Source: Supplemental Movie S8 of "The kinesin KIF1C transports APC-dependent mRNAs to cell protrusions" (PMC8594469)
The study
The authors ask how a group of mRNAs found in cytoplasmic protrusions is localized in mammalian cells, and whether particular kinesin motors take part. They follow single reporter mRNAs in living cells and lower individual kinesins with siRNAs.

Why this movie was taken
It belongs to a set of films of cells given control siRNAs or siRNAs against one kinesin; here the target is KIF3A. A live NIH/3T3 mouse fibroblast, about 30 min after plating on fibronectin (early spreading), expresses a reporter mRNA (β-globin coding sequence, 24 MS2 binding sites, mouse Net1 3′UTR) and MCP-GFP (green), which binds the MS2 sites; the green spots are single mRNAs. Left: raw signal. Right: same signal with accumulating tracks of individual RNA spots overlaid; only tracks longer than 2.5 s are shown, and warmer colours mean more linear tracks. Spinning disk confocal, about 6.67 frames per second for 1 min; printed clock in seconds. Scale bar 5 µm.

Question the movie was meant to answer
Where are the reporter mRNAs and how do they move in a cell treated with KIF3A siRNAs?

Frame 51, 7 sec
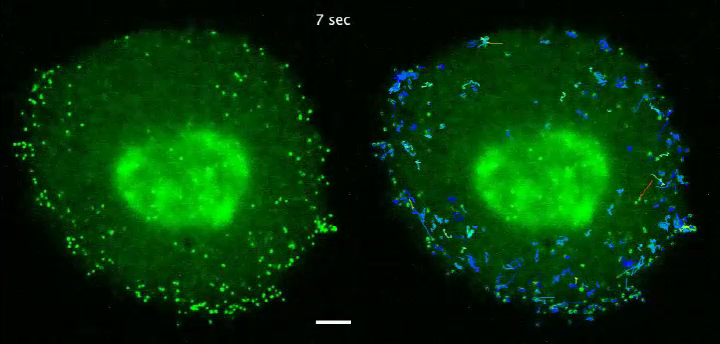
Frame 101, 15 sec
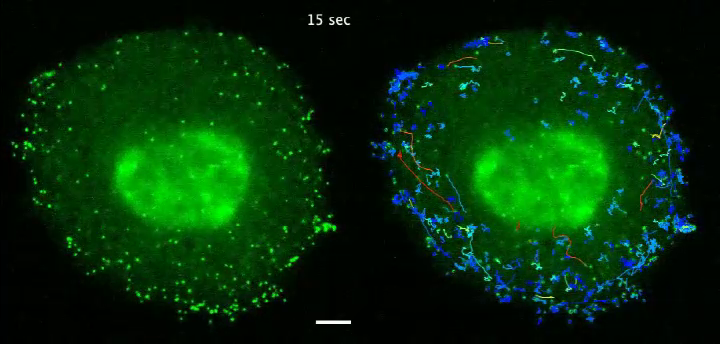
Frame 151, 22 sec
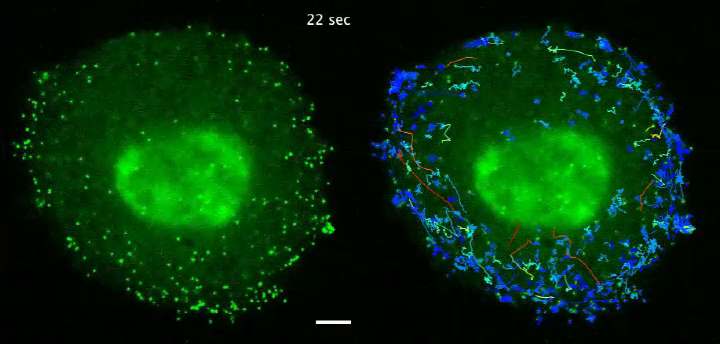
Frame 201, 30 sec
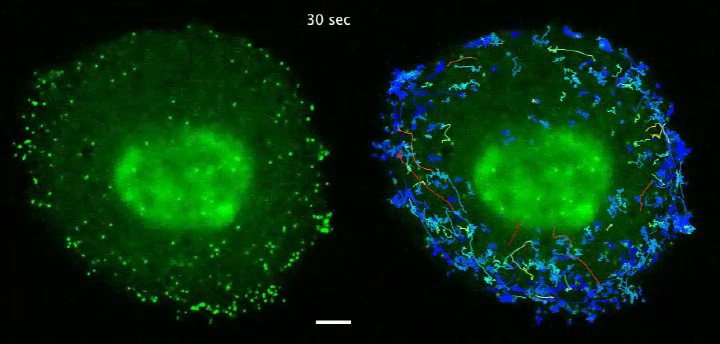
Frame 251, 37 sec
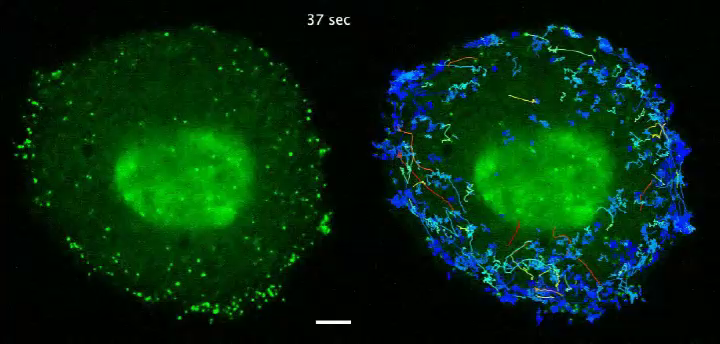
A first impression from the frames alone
Two reporter mRNAs take the same outward route about 12 s apart and turn through the same hook. Seen: one mRNA leaves a perinuclear spot at about 15.5 s, and another leaves the same spot at about 27.8 s and retraces its first 3 µm. The second passes the same junction and takes the hook followed by one molecule at 18-19 s. Inference: a few long-lived, possibly stable detyrosinated microtubules may act as preferred mRNA lanes, and the bend in the lane, not a motor switch, sets the hook. Caveat: two molecules overlap at about 17.4 s, so identity at the junction is uncertain.

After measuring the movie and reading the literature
Two mRNAs ride one hooked route, then part
In one living cell, two single messenger RNA spots left the same resting place near the nucleus 12 seconds apart, at similar speed, and followed the same path of about 7 micrometres round the same sharp bend before parting, which fits travel on one microtubule or a tight bundle that was not itself visible.

First, what cannot be shown. No tubulin is labelled in any of these films, so the track itself is unseen, and lane sharing did not repeat above chance in any of five other movies (nocodazole gave one borderline pair). The claim is one pair of molecules in one cell.

Single Net1-reporter mRNAs near the lower edge of the nucleus can rest for seconds and then run. One waits near (169,240), leaves at frame 107 and rounds a hook; a second leaves the same place at about frame 187 and does the same. Over frames 188-207 the second lies on average about 1 px (0.15 µm) from the first one's path. The shared stretch is 47 px, nearly 7 µm, more than double the 3 µm first described. Speeds are 2.7-2.9 µm/s. A kymograph for the whole minute shows two full transits, 12 s apart; other spots that rested at the start did not take the route. Drift and repeated frames are excluded.

The first reader's caveat stands. Another molecule heads for the junction, is lost at about frame 115, and two spots emerge at 118. Intensity leans towards two molecules crossing, but the merged spot is dimmer than their sum, and the incoming molecule would have had to speed up. Some molecule took the hook, and a later one took it again; which one is not proven.

The best account is successive transport on one microtubule or tight bundle (about 80%). Speeds fit KIF1C-mRNA co-transport in Fig. 6G, and the paper shows directed runs of this reporter need microtubules and KIF1C. That the lane's bend sets the hook is inferred. Detyrosination and unusual stability are untested; 15 s of persistence is ordinary. After the hook the molecules part, and others leave near the bend, so a junction fits better than one rail.

Against it: the pair was chosen afterwards, and small shifts and rotations of one path still give at least 40 px of sharing in 2.3% of draws. Cell-wide sharing in S8 is above a local-shift null (9 against 3.8, p=0.015) but not after correction for six movies. KIF1C siRNA has too few runs to judge, and nothing ties the finding to KIF3A.

The parts of the paper I viewed, including Fig. 4, measure displacement, linearity and speed, not route reuse. Repeated use of a few stable, modified microtubules by kinesin-1 was shown in 2009, where the kinesin-3 KIF1A was non-selective (PMC2749942). What is left is one single-mRNA example of a known behaviour.

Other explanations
1. Chance overlap in a cell crowded with tracks, about 0.08. For: 2.3% of nearby placements give ≥40 px; pair picked after the fact; no repeat in 5 other movies. Against: that null includes near-zero shifts, and start site, direction and hook all match at about 1 px.
2. Tracking error, about 0.03 for the shared route, about 0.3 for which molecule took the hook at frames 117-118. For: spots merge and A0 is lost at 115-116; my first follower lost both molecules at the hook. Against: hand-seeded and automatic tracks agree.
3. Both mRNAs ride a moving organelle or membrane tubule, about 0.05. For: a dark vacuole-like hole lies near the start. Against: nothing decisive; no organelle label, so untested.
4. Crossing microtubules with each molecule switching the same way at the bend, about 0.2 as a sub-case of the shared lane. For: several exits near the bend. Against: both rounded the hook without a long pause.
5. The lane is a selected stable, detyrosinated microtubule, about 0.25. For: APC-dependent RNAs need detyrosinated microtubules for localization (PMC5638855). Against: not visible here; the kinesin-3 KIF1A was non-selective in PMC2749942; 15 s is no evidence of stability.

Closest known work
Nearest, opened in passages: PMC2749942 (Cai 2009). Single kinesin-1 motors in COS cells move repeatedly on the same few tracks ('hot spots'), shown by later staining to be acetylated/detyrosinated microtubules; KIF17 and the kinesin-3 KIF1A were non-selective. Same: successive use of one track. Left as new here: one example with single Net1-reporter mRNAs as the visible cargo, including a shared sharp bend and a later parting, without tubulin.
PMC5638855 (Wang 2017, passages opened): detyrosinated microtubules needed for APC-dependent RNA localization; no routes in the passages read.
PMC12002053 (KIF1C-CNBP, passages opened): KIF1C co-traffics with mRNAs along linear paths; no route reuse in the passages found.
PMC6639396 (Rgs4 mRNA in dendrites, passages opened; abstract): sustained mRNA recruitment to synapses; not microtubule-resolved.
PMC5746200 (abstract only): microtubules of like orientation form bundles that bias transport.
PMC7710357 (Rab6 vesicles, searched for same-track wording, no match).

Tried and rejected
Drift, repeated frames and overlay artefact: rejected. One particle splitting at frame 117: disfavoured, not excluded, since the two later spots sum to about twice A1's earlier intensity. A predictive follower lost A1 and B at the hook, so positions were hand-seeded and snapped to local maxima, then matched by a separate linker. Cell-wide lane sharing as a general rule: not accepted. C retracing A2's branch: rejected, 2.4-10 px apart. Tests not run: pair null excluding near-zero shifts; blind manual tracking; tubulin co-imaging (impossible with these films).

